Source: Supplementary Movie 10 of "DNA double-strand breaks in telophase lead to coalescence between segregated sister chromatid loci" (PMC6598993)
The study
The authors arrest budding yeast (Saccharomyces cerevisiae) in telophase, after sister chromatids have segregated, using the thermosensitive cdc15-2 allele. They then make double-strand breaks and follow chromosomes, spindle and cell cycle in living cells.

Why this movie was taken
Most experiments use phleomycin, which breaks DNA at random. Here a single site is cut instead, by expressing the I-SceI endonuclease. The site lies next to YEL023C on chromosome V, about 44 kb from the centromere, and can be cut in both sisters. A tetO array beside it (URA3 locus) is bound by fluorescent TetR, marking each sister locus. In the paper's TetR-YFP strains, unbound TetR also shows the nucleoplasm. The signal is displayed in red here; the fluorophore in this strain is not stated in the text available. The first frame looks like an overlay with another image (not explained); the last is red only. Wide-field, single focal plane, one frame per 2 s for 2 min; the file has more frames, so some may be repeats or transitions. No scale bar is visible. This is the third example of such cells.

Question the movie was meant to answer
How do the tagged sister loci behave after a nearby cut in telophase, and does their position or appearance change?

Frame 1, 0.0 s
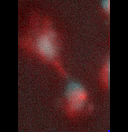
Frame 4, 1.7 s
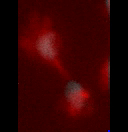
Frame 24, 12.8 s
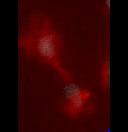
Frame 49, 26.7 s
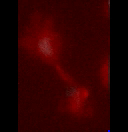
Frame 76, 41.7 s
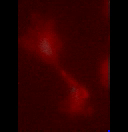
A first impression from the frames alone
A tagged sister locus appears to cross the neck as a line and recondense only after it has passed. Frames: a bright TetR strand leaves the upper nucleus, reaches the lower nucleus by about 24-27 s and detaches behind. It stays linear in the neck for tens of seconds and becomes a compact focus only by about 115 s, leaving a much dimmer strand. Inference: the array is held in extended form inside the narrow nuclear bridge, by confinement or by opposing pulls, and relaxes on exit. The crossing is also uneven: fast entry, slow slide, a pause at about 64-90 s, then a final advance. This suggests friction, an attachment being released, or intermittent pulling. The ratio of line length to final focus size could serve as an in vivo gauge of chromatin tension in telophase. A bulge of nucleoplasm remains the main alternative.

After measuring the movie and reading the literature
Broken chromosome site crosses yeast neck stretched out
In one filmed yeast cell in which a DNA cut had been induced, a tagged chromosome site appears to pass through the narrow neck as a stretched line and then gathers beside its sister, which the authors already describe; its uneven speed is not described but rests on this cell alone.

In this cell the sister chromatids have already separated, yet after I-SceI is induced one tagged sister appears to go back through the bud neck. This is one cell and one passage.

The tests that would settle what the strand is could not be run: there is no movie of free nuclear protein without the array, no uncut cell and no nuclear envelope marker. The test that could be tried, whether the line's integrated signal matches the focus, is inconclusive. Its value depends on the background and window (25 units, then 12-14). The last spot's local excess (37-53) overlaps that of the earlier single focus (20-43).

What is seen is clear. A bright strand of TetR-RFP extends from the upper nucleus, joins the lower one at about 26-33 s, detaches behind, and gathers into a spot at about 115 s. It is 0.85 of upper-nucleus brightness, against 0.36 for the trail left behind. Blur, repeated frames and the fading overlay do not produce that.

The rear edge moves at about 0.84 px/s, slows to 0.17, halts or slips back slightly between 64 and 92 s, and advances again at 0.19 px/s, in the same order at four thresholds. It is read on a straight axis in a single plane while the strand bows, so focus or bending may account for the pause.

The first reader missed that the lower nucleus had its own focus from the start. The last spot is therefore at least partly the two sisters together, besides the line shortening.

In both other I-SceI movies a clear focus briefly becomes a streak, or two spots, at the neck. Neither shows the long stepped passage. In Movie 1, after phleomycin, a telomere array crosses as a round focus, so the linear form is not obligatory. I put extended array at about 0.7 and a bulge of unbound TetR at about 0.2.

The cause is untested. Decondensation, confinement and opposite pulls all predict a line, and a tension gauge is not supported.

The authors already report the central fact: the array 'appeared as a line rather than a focus', and the Movie 10 legend describes the trapped linear form and the merging. Supplementary Fig. 8, the one figure of this experiment, was opened and has no kinetics. The nearest outside work, Renshaw 2010, measured stretch and recoil of chromosome arms in normal anaphase. What is left as new is the stepped timing and the duration in one of three filmed cells. The finding is real and mainly already in the source paper.

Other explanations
1. Nucleoplasm with unbound TetR-RFP bulging along the bridge: about 0.2. For: unbound TetR fills both nuclei and a dim bridge remains (0.36); moving bulges exist in phleomycin bridges (Fig. 3e); array signal not shown to be conserved. Against: definite rear edge, brighter than bridge before and after, later bright spot; streaks from clear foci in Movie 8.
2. Focus change or bending of the strand out of plane or off axis: about 0.05 for the line, 0.4 for the pause. For: single plane, fixed axis, lower nucleus reshapes at 45-75 s, slightly negative speed in the pause. Against: bright strand and dim trail lie in the same images.
3. Motion blur of a fast focus: under 0.03; the line lasts tens of distinct images.
4. Repeated frames or overlay ghost: under 0.02 for the line; about 55 distinct images show it and the ghost stays in place.
5. Last bright spot due to sisters overlapping, without recondensing: cannot be excluded for the brightness; shortening of the line at 92-117 s shows some gathering.

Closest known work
PMC6598993 (opened): the source, same cell; reports line at the neck, merging and a decondensation reading; lacks kinetics. What is left as new is only the stepped timing and duration in this one cell. PMC2938479 (opened, selected passages): nearest outside paper, Renshaw 2010; tetO-marked loci on chromosome XV in normal anaphase move one by one to the bud with regional stretching of 2.1-2.4 fold and condensin-dependent recoiling; same stretch-then-recoil idea, but measured as distance between loci, no cut, no regression, and no array seen as a line in the passages read. PMC12604858 (word search in the paper, no match for linear, stretch, bud neck, I-SceI or tetO): same topic, cohesin and repair. PMC11253511 and PMC8009378 (not opened; abstract openings only): Msc1 in late-mitosis repair; dicentric chromosomes.

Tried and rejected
Steepest-slope edge tracking jumped to the lower nucleus and was dropped. Threshold tracking gave a wrong -1.9 px/s for 24-42 s because of three early points at the lower nucleus; repeated from 31 s at four thresholds. Array-signal conservation is inconclusive. Signal budget: upper share fell from 0.556 to 0.504, lower rose from 0.330 to 0.393; fits transfer, but also uneven bleaching or focus. Conversion to micrometres and comparison with array length dropped: no scale or copy number found. Literature searches gave only Renshaw 2010 as a near match.

